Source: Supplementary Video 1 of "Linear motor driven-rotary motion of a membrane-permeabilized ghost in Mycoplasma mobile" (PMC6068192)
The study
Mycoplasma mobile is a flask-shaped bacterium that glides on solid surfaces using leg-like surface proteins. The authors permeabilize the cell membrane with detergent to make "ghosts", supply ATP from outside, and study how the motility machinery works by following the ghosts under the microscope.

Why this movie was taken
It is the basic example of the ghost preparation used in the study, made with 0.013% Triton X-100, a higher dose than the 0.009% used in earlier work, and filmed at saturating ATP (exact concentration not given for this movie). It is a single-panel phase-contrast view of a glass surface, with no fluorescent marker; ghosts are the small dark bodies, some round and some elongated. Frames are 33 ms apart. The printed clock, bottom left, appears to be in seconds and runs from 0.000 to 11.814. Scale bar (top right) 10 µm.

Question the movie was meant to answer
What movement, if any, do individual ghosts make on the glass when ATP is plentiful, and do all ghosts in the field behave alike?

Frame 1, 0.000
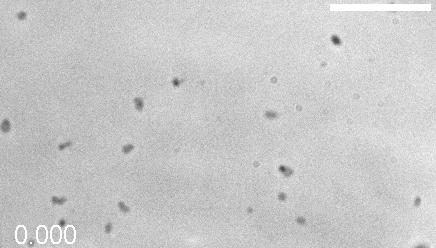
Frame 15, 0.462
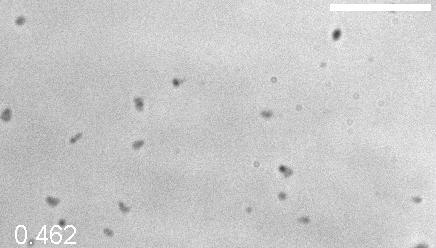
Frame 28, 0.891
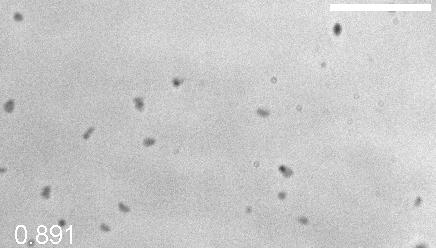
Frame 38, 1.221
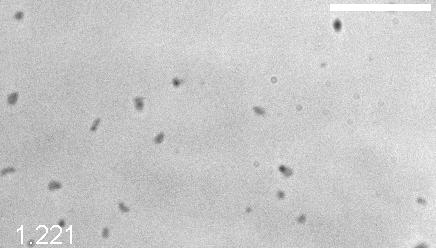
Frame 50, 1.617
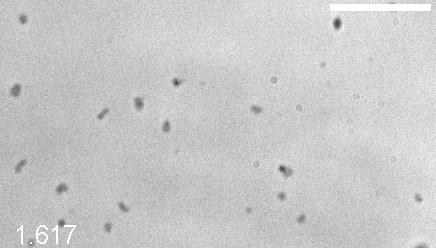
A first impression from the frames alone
A glider's path tightens into a clockwise arc and the same ghost then pivots clockwise on the spot. The sheets show this ghost heading one way, then climbing, doubling back and turning down the field along a clockwise arc of roughly 0.8 µm radius (frames 15-50). It then stays within about 0.2 µm and its body axis goes on turning clockwise. The turning sense is the same before and after capture. Inference: rotation here may be the limit of asymmetric gliding, with one flank holding more and more until the arc collapses onto a pivot, rather than a separate motor mode. A direct glide-to-pivot conversion in one ghost is stronger evidence for a shared mechanism than separate gliders and rotators.

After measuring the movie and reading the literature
A gliding bacterial ghost snags and then pivots
One detergent-opened Mycoplasma mobile ghost glided round a clockwise curve, stopped within about a quarter of a second, and then turned slowly clockwise almost on the spot, as expected if its gliding legs kept pulling against a new, unseen anchor.

Two limits come first. Only one ghost shows the conversion, and two tests went against the first reader: the curve does not tighten before capture, and the only other glider captured in this movie did not rotate. Whether sense is inherited needs many events, which these files lack.

Mycoplasma mobile pulls itself over glass with many small legs. Ghosts made with extra detergent glide or spin in place, and the source paper favours the idea that spinning is the same pulling acting around a snagged patch of membrane.

Tracking shows this ghost held and stretched for ten frames, then gliding at about 3 µm/s round a clockwise arc of about 0.7 µm radius. It turned 211° in about a second; 38 windows from other gliders never exceeded 70°. The path opened slightly, to about 1 µm. At frames 43-50 speed collapsed, the axis snapped 121° clockwise, and the centre of rotation moved to 0.10-0.17 µm right of the centroid. The ghost then turned clockwise at about 0.19 Hz, with its pivot shifting toward the rear and wandering, and stalled after frame 310. That is far slower and less fixed than its neighbours, which turn at 0.9-1.4 Hz.

What is seen is a one-step change from gliding to pivoting with the same sense. The likely cause, an off-axis anchor with the legs still pulling, is inferred. It matches the geometry of the paper's Figure 3g, where the tethered side sets the sense. Gliders' curves do not predict spin here: 9 of 14 glider track segments turned anticlockwise, 4 ran nearly straight and 1 turned clockwise, yet the three steady rotators are clockwise.

The reverse event helps the shared-motor idea. In Video 3, two of four tracked pivoters were released. One circled anticlockwise for over ten seconds, drew out into a long body with a held rear, then left at 3-4 µm/s. That release followed sialyllactose, added around 10 s, so treatment may have helped; the other came before it. Both left nearly straight, which speaks against a lasting turning bias.

A loose tether during the arc cannot be excluded: the arc has a fixed centre, and similar orbits occur in Video 4. No anchor or strand is resolved.

The paper describes gliders and rotators as populations and I found no conversion within one ghost. The nearest precedent, a 2012 paper on pivoting elongated cells, was not available. This is a single-ghost illustration of the paper's favoured model: a new case of a known kind, of modest interest.

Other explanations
1. First reader's version: asymmetric gliding whose arc tightens gradually onto a pivot. About 0.08. For: same sense and a strongly curved arc. Against: radius flat, then wider, then a one-step collapse; axis rate -212, -618, -69°/s; of 14 glider track segments in this movie (some the same ghost before and after a merge) 9 turned net anticlockwise by over 20°, 4 stayed within 15° of straight and 1 turned clockwise, while the 3 steady rotators are clockwise.
2. The arc was already a loose tethered orbit that slipped and was replaced by a shorter hold. About 0.3 for the arc; compatible with the best explanation of the capture. For: fixed centre, residual 0.016 µm; far more curved than other gliders; orbits of similar size in Video 4; ghost held in frames 1-10. Against: no dark strand toward the arc centre, though a thin strand may be invisible; constant-curvature gliding gives the same circle.
3. Separate rotary motor (internal F-type ATPase homologue on glass). About 0.08 here. Against: off-centre wandering pivot; stretch and release in Video 3. Not tested in this ghost, and nothing here bears on propeller ghosts.
4. Ghost simply stuck at frame 44 and the slow turn is a partly jammed glider dragging round, without a defined pivot. About 0.2, and shades into the best explanation. For: slow rate, wandering centre, final stall.
5. Same sense by chance: a single event matches half the time. Not excluded.
6. Tracking or drift artefact: rejected; the arc is visible by eye, static ghosts stay within 0.02-0.11 µm, no repeated frames.

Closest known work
PMC6068192 (source, opened): nearest known result that I could open; same movie, same explanation. Left as new: one ghost changing from gliding to pivoting, and two pivoters released into translation. PMC3256606 (Nakane & Miyata 2012, J Bacteriol, 'Mycoplasma mobile cells elongated by detergent and their pivoting movements in gliding'; tried, not available): known only by title and the source's remark that an elongated cell's pivoting suggests independent gliding units. It may already show such a conversion; not checked. PMC4937208 (Tanaka 2016, passages read): cells pulled on glass elongate under tension and non-specific binding is measured; no conversion to rotation in the passages returned. PMC8498583 (M. pneumoniae, passages read): stall force and steps; no pivoting in passages returned. PMC13056149 (diatoms, abstract opening only): contact-site switching changes path curvature, a distant analogue.

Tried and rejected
Gradual tightening (windowed radii): against. Pre-existing stuck spot at the capture site (positive control passed): none. Strand to arc centre: none seen; the spot measure in that call was contaminated by the ghost's own edge and is not used. Link of glider curve sense to rotator sense: not seen. Second capture, track 44: glided, stopped near frame 200, shortened and stayed put without rotating. Curved exit after release in Video 3: both exits nearly straight. Axis-turn totals of faint round spots in a check are noise. Video 4 checked after drift correction. Literature searches found no report of the transition. Not possible here: scoring sense over many glide-to-pivot events, imaging the anchor, blocking legs in a converting ghost.

